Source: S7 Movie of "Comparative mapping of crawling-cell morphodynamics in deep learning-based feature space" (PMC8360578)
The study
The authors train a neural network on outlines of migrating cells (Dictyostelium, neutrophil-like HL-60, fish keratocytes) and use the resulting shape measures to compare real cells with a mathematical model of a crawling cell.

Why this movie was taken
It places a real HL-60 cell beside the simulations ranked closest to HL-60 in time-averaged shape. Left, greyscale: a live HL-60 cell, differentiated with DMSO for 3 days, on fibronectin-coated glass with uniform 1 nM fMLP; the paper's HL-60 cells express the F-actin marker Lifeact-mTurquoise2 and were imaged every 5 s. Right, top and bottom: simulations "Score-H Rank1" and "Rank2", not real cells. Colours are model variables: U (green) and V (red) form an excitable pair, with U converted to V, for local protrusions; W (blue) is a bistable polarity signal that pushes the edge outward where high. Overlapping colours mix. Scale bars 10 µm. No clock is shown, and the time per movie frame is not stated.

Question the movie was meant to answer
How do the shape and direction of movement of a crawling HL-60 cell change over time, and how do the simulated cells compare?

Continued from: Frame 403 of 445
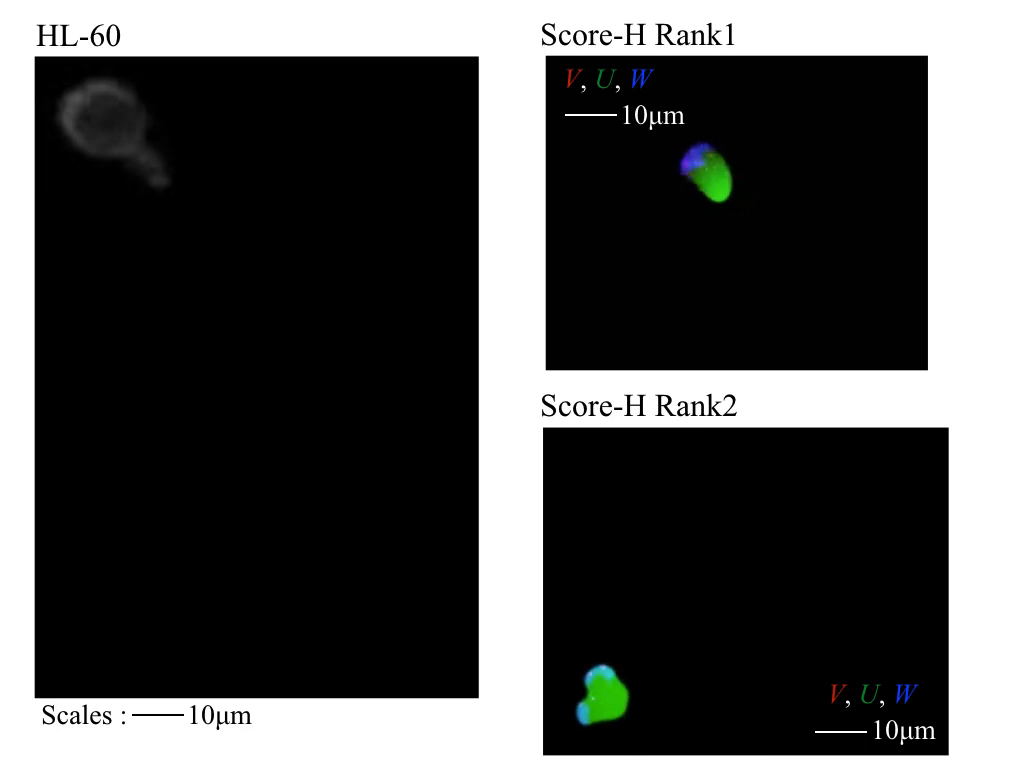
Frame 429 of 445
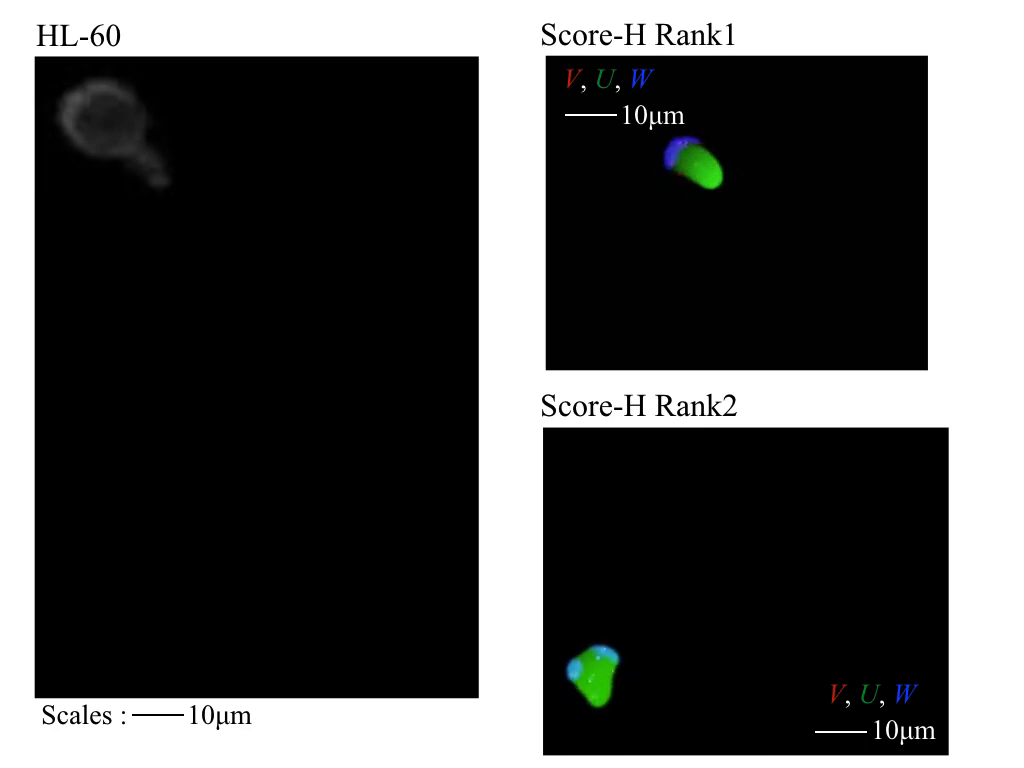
Rank2's late-growing W domain won and then broke up in turn. The older lobe ahead of it lost its W first, persisted briefly as a W-free corner, and was then drawn in, again as expected if W holds an edge out. Meanwhile the upper domain enlarged into a single cap that swung the cell toward its side, with front and rear each shifting about 4 µm. So a domain that began as a small spot can take over the whole front. The cap then spread along the front and down one flank, thinned, and split into a larger front domain and a flank spot, with a flattened W-poor edge between them. Limited W, or instability of a stretched domain, could each explain the repeat.

Rank1 avoided splitting. Its W first gathered on the flank side, then spread back across the front as a crescent; the front moved 3–4 µm while the U-rich rear followed and swung into line.

The HL-60 panel remains held.

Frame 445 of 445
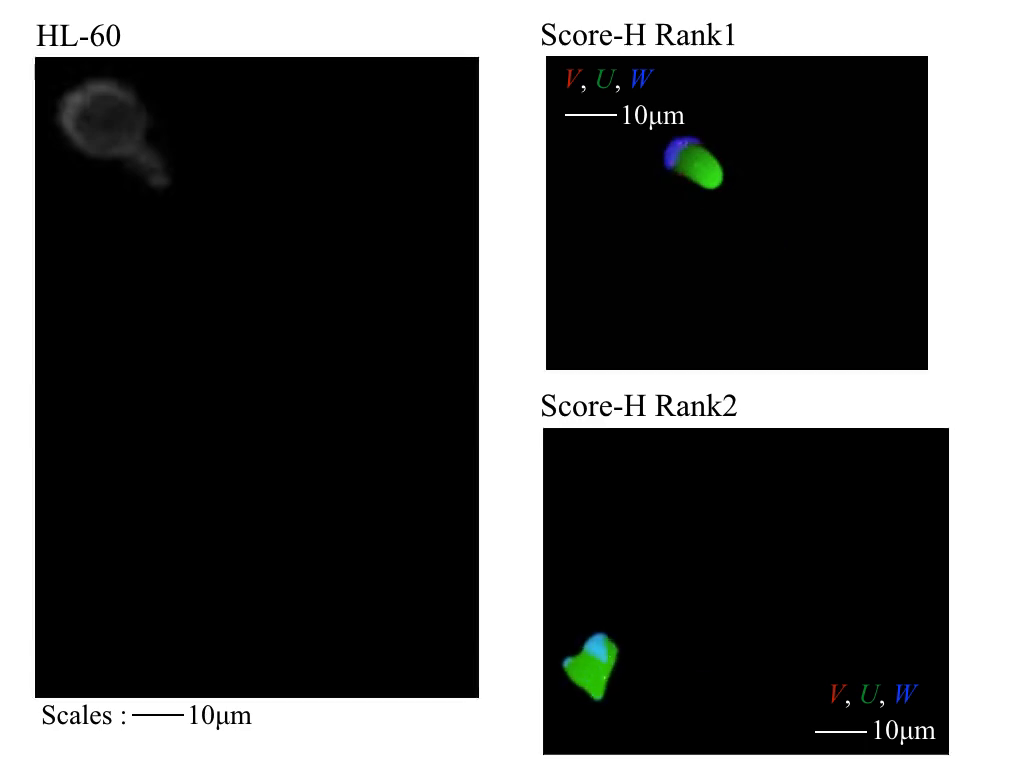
Rank2's split front is resolving toward its larger W domain, but the rivalry is not over when the movie ends. The front and flank domains first coexisted; the flank domain then dwindled to a spot on a pointed corner, while the front domain shifted inward from its outer corner, leaving that corner W-free, and regathered as a cap. This cap pushed the front out about 2 µm. A W patch also appeared near the rear and vanished, leaving a narrower tip that moved in only 1–2 µm, so the body is now three-cornered. W's brief push at the rear could explain the tip, as in earlier challenges.

Rank1 no longer changes, so its panel has probably reached a held final frame too, like HL-60.

Overall, the living cell and both models steer by redistributing activity at the front, with the rear following. Rank2's repeated splitting and rear challenges have no clear match in the HL-60 recording. Speeds cannot be compared without a stated time scale.

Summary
The HL-60 cell crawls by pairing a protruding, Lifeact-rich front with a retracting uropod. Uniform fMLP gives no direction, so the cell itself must set its heading. It travelled roughly 100 µm net before its panel froze at frame 115. It ran nearly straight to frame 39, with a fairly steady front and a rear that moved in steps. By frame 54 one lobe had replaced the broad front, and by 67 the uropod had swung in behind it. The front broadened partly back toward the old heading by 81, narrowed by 95, veered again by 107, and ended round with a beaded tail. Lifeact followed the shape, concentrating in the front when it narrowed (almost twice the mid-body signal at 65) and dispersing when it broadened (about 1.2 times at 81).

In the models, W pushes the edge outward. W domains spread, split and competed, and the winner set the heading, while W covered a fairly steady fifth of each cell. Rank1 went about 34 µm and ended elongated, its panel freezing at 429; Rank2 went about 60 µm, with repeated splits and rear W patches, ending three-cornered. Time per frame is unstated. The HL-60 panel changes every second movie frame; if each change is one 5 s interval, the cell moved about 22 µm per minute.

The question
The movie answers it partly. The HL-60 cell clearly keeps a front–tail axis while its shape cycles between broad, tapered and tailed, and it turns when protrusion shifts along the front (frames 15–39 straight, 54–107 turning). The models share a persistent front, a tapering or rounded rear, and steering by front redistribution (Rank1: 67, 304; Rank2: 67, 304). They differ in detail: both are about half the HL-60 cell's length, Rank1 lacks the thin, knobbed uropod, and both often carry two rival W domains (roughly 30% of Rank1 frames and 40% of Rank2 frames), with rear challenges clearest in Rank2. One living cell, a held panel and no time scale for the simulations prevent comparing speeds, turning rates or typical behaviour. Matching average shape does not establish matching mechanism.

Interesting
First, the uropod stalled, stretched and then retracted quickly (frames 31–39), yet retracted without a clear pause by 107. Rear adhesion and contraction may be only loosely coupled to protrusion. I am fairly confident of the movement, but not of its cause. In mouse neutrophils, losing filamin-A weakens RhoA–myosin activity at the rear and raises adhesion, and uropod retraction fails [PMC3808352], so both causes are plausible. Imaging myosin II and integrins, varying fibronectin and inhibiting ROCK would test it.

Second, the HL-60 front turned before its rear (54–67, 81), with Lifeact gathered in the leading lobe from about 49 and again at 89–99. Local actin assembly may steer, with the uropod pulled into line. Confidence is moderate for one cell. Other work supports the first half: optogenetic PI3K activation on one side of an HL-60 cell turns it that way [PMC10553818]. Imaging RhoA at the rear during such a turn would test whether the uropod merely follows.

Third, Rank2's rear tip was held out while W-positive and retracted after W loss (275–304, 373–403), and a domain that had shrunk to a speck took over the front (376–429). No such rear challenge was evident in HL-60, whose backs are relatively insensitive to front-type stimulation in other work [PMC10553818]. The model may under-represent rear inhibition; this is tentative. Adding it to the model, and weakening RhoA in cells, would test it.

